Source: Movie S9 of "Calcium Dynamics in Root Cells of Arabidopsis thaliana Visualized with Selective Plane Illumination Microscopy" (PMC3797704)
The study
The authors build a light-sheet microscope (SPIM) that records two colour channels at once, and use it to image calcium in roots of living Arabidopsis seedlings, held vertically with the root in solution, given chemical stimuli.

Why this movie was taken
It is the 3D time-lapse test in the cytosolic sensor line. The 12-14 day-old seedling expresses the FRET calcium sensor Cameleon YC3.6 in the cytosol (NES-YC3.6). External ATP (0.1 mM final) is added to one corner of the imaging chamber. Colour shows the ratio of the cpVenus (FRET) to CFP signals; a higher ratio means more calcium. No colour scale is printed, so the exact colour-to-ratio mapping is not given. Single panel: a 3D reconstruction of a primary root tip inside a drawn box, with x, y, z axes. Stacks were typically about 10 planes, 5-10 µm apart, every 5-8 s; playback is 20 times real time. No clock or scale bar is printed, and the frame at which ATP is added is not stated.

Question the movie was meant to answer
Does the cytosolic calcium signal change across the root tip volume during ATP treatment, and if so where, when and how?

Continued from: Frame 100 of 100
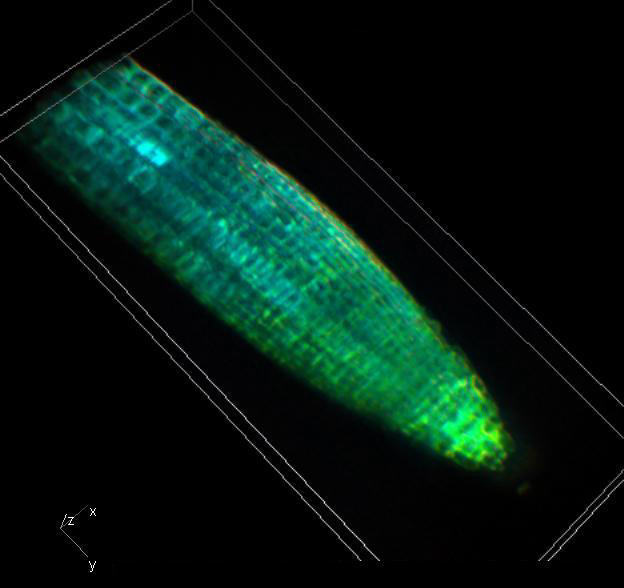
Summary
Cells of the resting root tip keep cytosolic calcium low by pumping it into the wall, vacuole and other stores. In other work, extracellular ATP binds DORN1/P2K1 and lets calcium in, and NES-YC3.6 reports the rise. Most stacks are shown for two frames, so the 100 frames hold 51 stacks; times assume 5-8 s per stack, about 4-7 min in all.

Calcium is stable until about frame 10. At frame 12 (about 30-50 s) it rises abruptly in the cap, youngest meristem and both flanks, then reaches most of the tip by frame 16, 10-16 s later. Older cells and cap recover first; the meristem falls partway and holds. A slower second rise builds in the outer files of both flanks behind the meristem from frame 24 to 31 (about 1-2 min) and fades by frame 38.

A second abrupt response begins in the inner cap at frames 46-48 (about 2-3 min), moves inward and has mostly faded by frame 58. A third, weaker one builds along the flanks by frame 82, includes a brief cap rise around frame 93, and has nearly gone by frame 100. The tip ends near its starting gradient. Removal therefore still works, while entry probably switches on and off.

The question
Yes, the cytosolic signal changes across the visible tip, and the movie answers where and in what order fairly clearly. Frames 12-16 show tip and flanks responding first, then most older files; frames 16-38 show zone-specific recovery and the second rise behind the meristem; frames 46-58 show the second response, and frames 82-100 the weaker third.

The answer is partial overall. The addition time is not given and no untreated or solution-only control is shown, so ATP as the cause and the true delay remain inferred; adding solution alone can give a touch response (PMC10286661). Without a scale, calcium cannot be quantified. A single viewing angle resolves depth poorly, although the authors' single-plane movie of the same sensor and ATP dose (Movie S7) also starts at tip and flanks and reaches the older centre last.

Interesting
1. The bright older file responds late and weakly while its neighbours respond strongly (frames 14-18), then stays slightly raised until late in the movie and ignores the second response. It may lack receptor or ATP access, but excess or damaged sensor could also explain it. The contrast is certain, its cause is not. Test with ionophore calibration, a calcium-insensitive sensor and cell-identity and DORN1 reporters.

2. Calcium rises repeatedly, about 1.5-3 min apart, the last time more weakly. The slower rise behind the meristem resembles the sub-apical second phase known in roots (PMC10286661). The later pulses could be oscillation under lasting ATP, as reported in root cells (PMC6943698), or renewed exposure. I am confident of the episodes, but not of the cause; the companion nuclear movie with the same ATP dose (Movie S8) shows only one response. Test with steady perfusion or timed ATP pulses alongside a dye tracer, with mock additions and *dorn1* mutants.

3. Cap and meristem end their responses differently: the cap recovers while the meristem is still high or rising (frames 18, 52), and the meristem recovers faster the second time. Movie S7 shows the same early cap recovery. Cell type may set channel closure or pump activity. I am fairly confident of the timing, and moderately confident that it belongs to the cells. Test with uniform ATP delivery, pump mutants (*aca*) and single-cell decay measurements across several roots.

